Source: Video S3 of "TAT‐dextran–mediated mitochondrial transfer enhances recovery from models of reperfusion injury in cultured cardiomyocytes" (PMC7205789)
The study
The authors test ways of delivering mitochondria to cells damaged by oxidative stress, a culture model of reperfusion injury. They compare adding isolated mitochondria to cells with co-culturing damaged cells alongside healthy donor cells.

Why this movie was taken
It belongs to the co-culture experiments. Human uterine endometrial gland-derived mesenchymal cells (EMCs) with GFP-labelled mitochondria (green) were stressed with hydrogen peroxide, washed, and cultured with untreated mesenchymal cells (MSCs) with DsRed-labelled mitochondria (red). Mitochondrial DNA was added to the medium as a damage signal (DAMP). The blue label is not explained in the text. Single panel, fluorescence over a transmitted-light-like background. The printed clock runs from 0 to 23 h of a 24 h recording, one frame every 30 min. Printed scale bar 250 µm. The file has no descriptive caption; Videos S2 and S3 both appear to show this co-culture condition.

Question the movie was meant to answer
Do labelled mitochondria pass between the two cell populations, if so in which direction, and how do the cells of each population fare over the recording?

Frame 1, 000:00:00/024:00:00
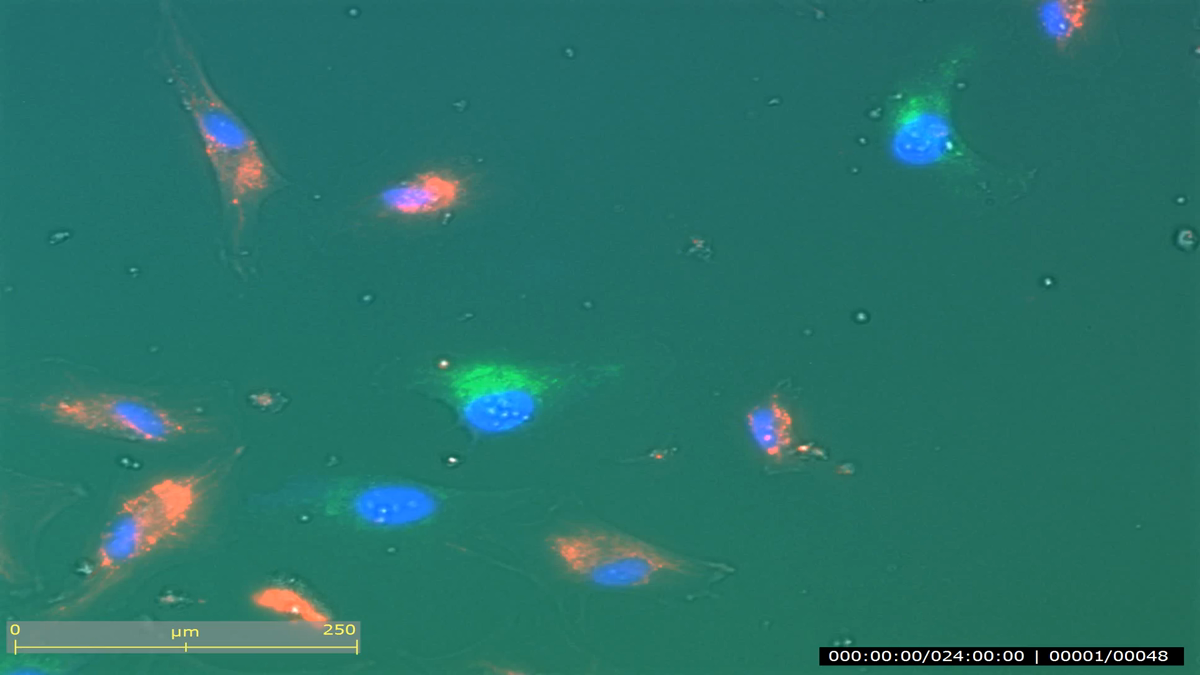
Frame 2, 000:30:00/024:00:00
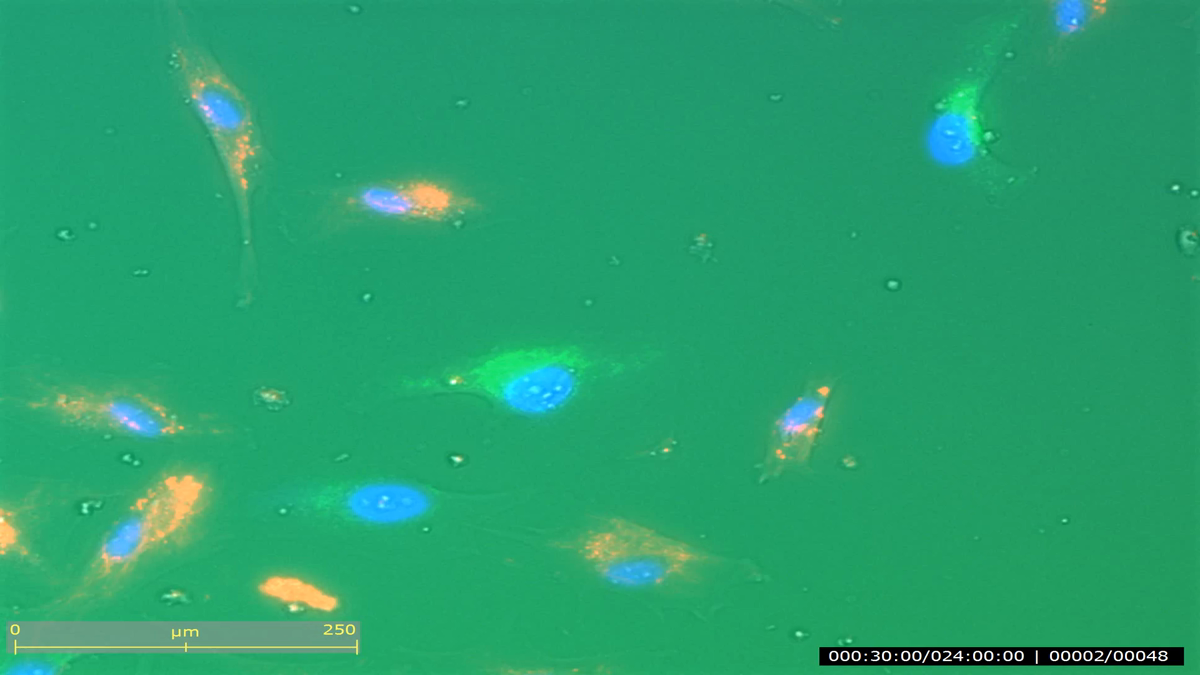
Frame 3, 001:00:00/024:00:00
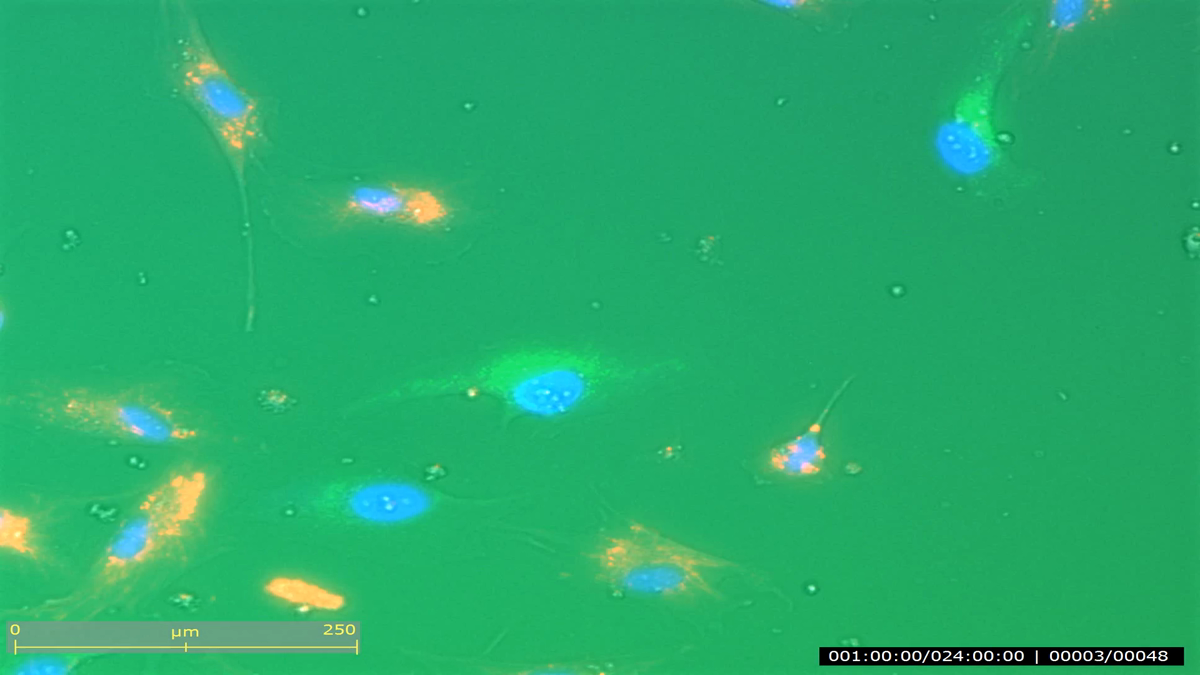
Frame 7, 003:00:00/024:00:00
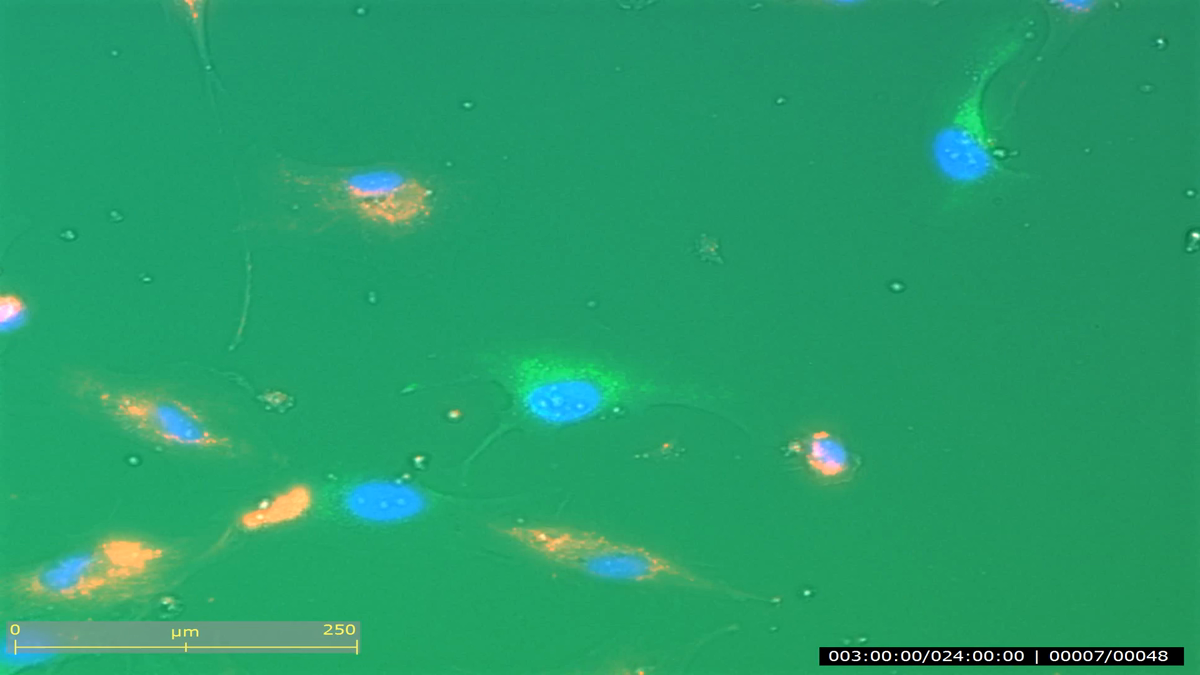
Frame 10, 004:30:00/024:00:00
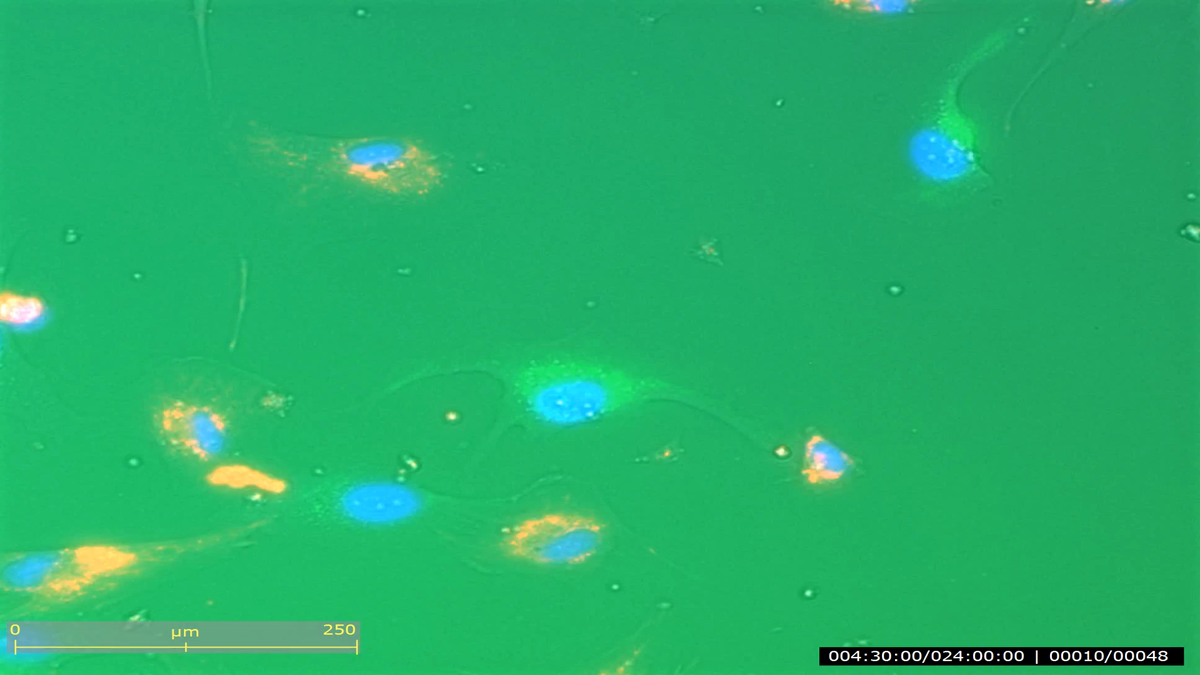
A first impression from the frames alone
EMCs closest to donor MSCs collapse first and the most isolated EMC collapses last, the reverse of a simple rescue pattern. Seen: the weak EMC had the DsRed-rich body, the lower-left MSC's process and the lower MSC at or near its edge, and collapsed first (9:00-9:30). The lower-left EMC, beside the lower-left MSC, followed at 10:00-10:30. The central EMC, with only intermittent process contact, collapsed at 16:00-16:30. The upper EMC, with no sustained visible MSC contact, collapsed at 18:30-19:00. Inference: donor proximity gave no visible protection. Contact might speed detachment, or local crowding, debris or dose might differ. There are only four cells, and GFP level is confounded with position because the first EMC to die was also the most weakly labelled.

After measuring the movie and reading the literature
Donor-cell closeness not shown to time death
Four injured cells did round up one after another as described, but the last one was touched by a donor cell early on, and across 18 such deaths in three movies the dying cell was the one closest to donor material only 6 times (about 3.5 expected by chance), which neither shows a link nor rules out a modest one.

The claim was that stressed EMCs nearest donor MSCs collapse first and the most isolated last. What it needs, and lacks, is H2O2-only and unstressed-EMC controls, scored contact time, and more cells. None of these is available or was done, so cause cannot be tested.

The times are right for 4 of 4 EMCs: frames 20, 22, 34 and 39.

Proximity is mixed. At frame 1 the first cell to die is furthest from an MSC nucleus (172 um) and the last (131 um) is closer than the central one (147 um). Averaged to the nearest red patch the order is LL 45, weak 61, central 100, upper 112 um, 5 of 6 pairs as claimed; four cells do that by chance about one time in six. The upper EMC is, on these averages, the furthest, but it was not without contact: a process from an MSC reaches it in frames 3-10 and an MSC returns nearby before its collapse.

S1 and S2 add 20 EMCs and 16 collapses. One measurement supports the claim: frame-1 distance to red material, all three movies, 0.73, p=0.004. It weakens in S1+S2 from p=0.017 to 0.16 without two S1 cells stacked on an MSC that collapsed within an hour. Nearest-nucleus distance does not support it (p=0.37). Asking, about an hour before each of 18 informative deaths, whether the dying EMC was the closest of those at risk gives 6 of 18 (3.5 expected), 8 of 18 in the closer half, and a hazard ratio of 1.45 per SD closer (0.85-2.61), or 0.99 (0.60-1.77) without those two cells. S3 leans for the claim (2 of 3), S2 against (1 of 6). This test would detect a true ratio of 2 only 48% of the time, so it is no proof of absence.

EMCs also round up without MSCs: 3 of 6 in S4, which carries isolated mitochondria and is not a clean control.

My reading, inferred, is uneven H2O2 injury with a chance order in this field. The paper reports EMC bursting with or without DAMPs and DsRed mitochondria in only 12.4% of co-cultured EMCs, so no visible rescue is unsurprising; its contact claim concerns MSCs. In one EMC an MSC moved closer before collapse (172 to 92 um), so cause could be reversed.

Low GFP as a marker of early death is not supported beyond S3; S1 and S2 lean the other way, unstably.

Nearest opened paper outside the source: PMC5260876, MSC protection. Verdict: real times, overstated contact pattern, link unproven.

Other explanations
1. MSC proximity hastens EMC collapse (about 12%). For: frame-1 patch metric p=0.004 pooled; hazard ratio 1.45 (0.85-2.61); S3 alone at 1 h lag 7.35 (0.87 to search bound), at 0.5 h lag lower limit 1.01, from three deaths only. Against: nearest nucleus p=0.37 pooled; ratio 0.99 without S1 19a/b; S2 leans the other way.
2. Reverse cause, MSCs approach failing EMCs (about 12%). For: nearest MSC to the weak EMC goes from 172 to 92 um before collapse; the dead remnant ends against an MSC. Against: seen in one EMC; central shows no net approach; engulfment not resolved; not tested in S1/S2.
3. EMC state or GFP level sets the order (about 8%). In S1/S2 brighter GFP goes with EARLIER death (p=0.002), opposite to S3 where the weak cell died first. Other GFP measures give 0.62-0.77, p 0.008-0.20; brightness may reflect rounding.
4. MSCs protect (about 3%). S2 leans this way without significance (ratio 0.74, 0.25-1.75; mean rank 0.71, p=0.08 at 2 h lag).

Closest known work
Nearest opened: PMC7205789 (source): EMC bursts and contact-linked MSC bursts; no EMC timing or distance. PMC5260876 (opened by passage): MSC mitochondria protect rotenone-stressed corneal cells; transwell separation blocks transfer and leaves weaker, partial protection; population readout, opposite direction to this claim. PMC10349065 (opened by passage): MSCs engulf dead neutrophils and thymocytes; bears on rival 2 only. Abstract only: PMC6500894, review of MSC mitochondrial transfer as a double-edged sword; PMC11468280, Hoechst in live imaging. Six searches found no time-to-death against MSC-distance analysis. What would be new is that relation itself, and it is not established here.

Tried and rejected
Several metrics were tried, uncorrected. Frame-1 nearest MSC nucleus p=0.37, mean of three p=0.11. Frame-1 DsRed patch p=0.004 pooled, FOR the claim; S1+S2 0.017, then 0.16 without 19a/b and 0.21 for deaths after 1 h. Risk-set test: three thresholds, mean rank 0.48-0.55, p 0.47-0.73 (late deaths at the strictest threshold 0.64, p=0.064, towards FARTHER cells dying); three lags, hazard ratios 1.42, 1.45, 1.16, all intervals include 1. Positive controls: frame-1 test found a strong injected distance effect 30/30; risk-set test found ratios 1.5, 2, 3, 5 in 22, 48, 84, 97% and no effect in 2%. GFP: checks. Limits: collapse frames read by eye to about one frame (two for some S2 cells); cells within a movie not independent; some tracks slip near collapse; DsRed misses thin processes. A check failed on a code error and was rerun as 17.

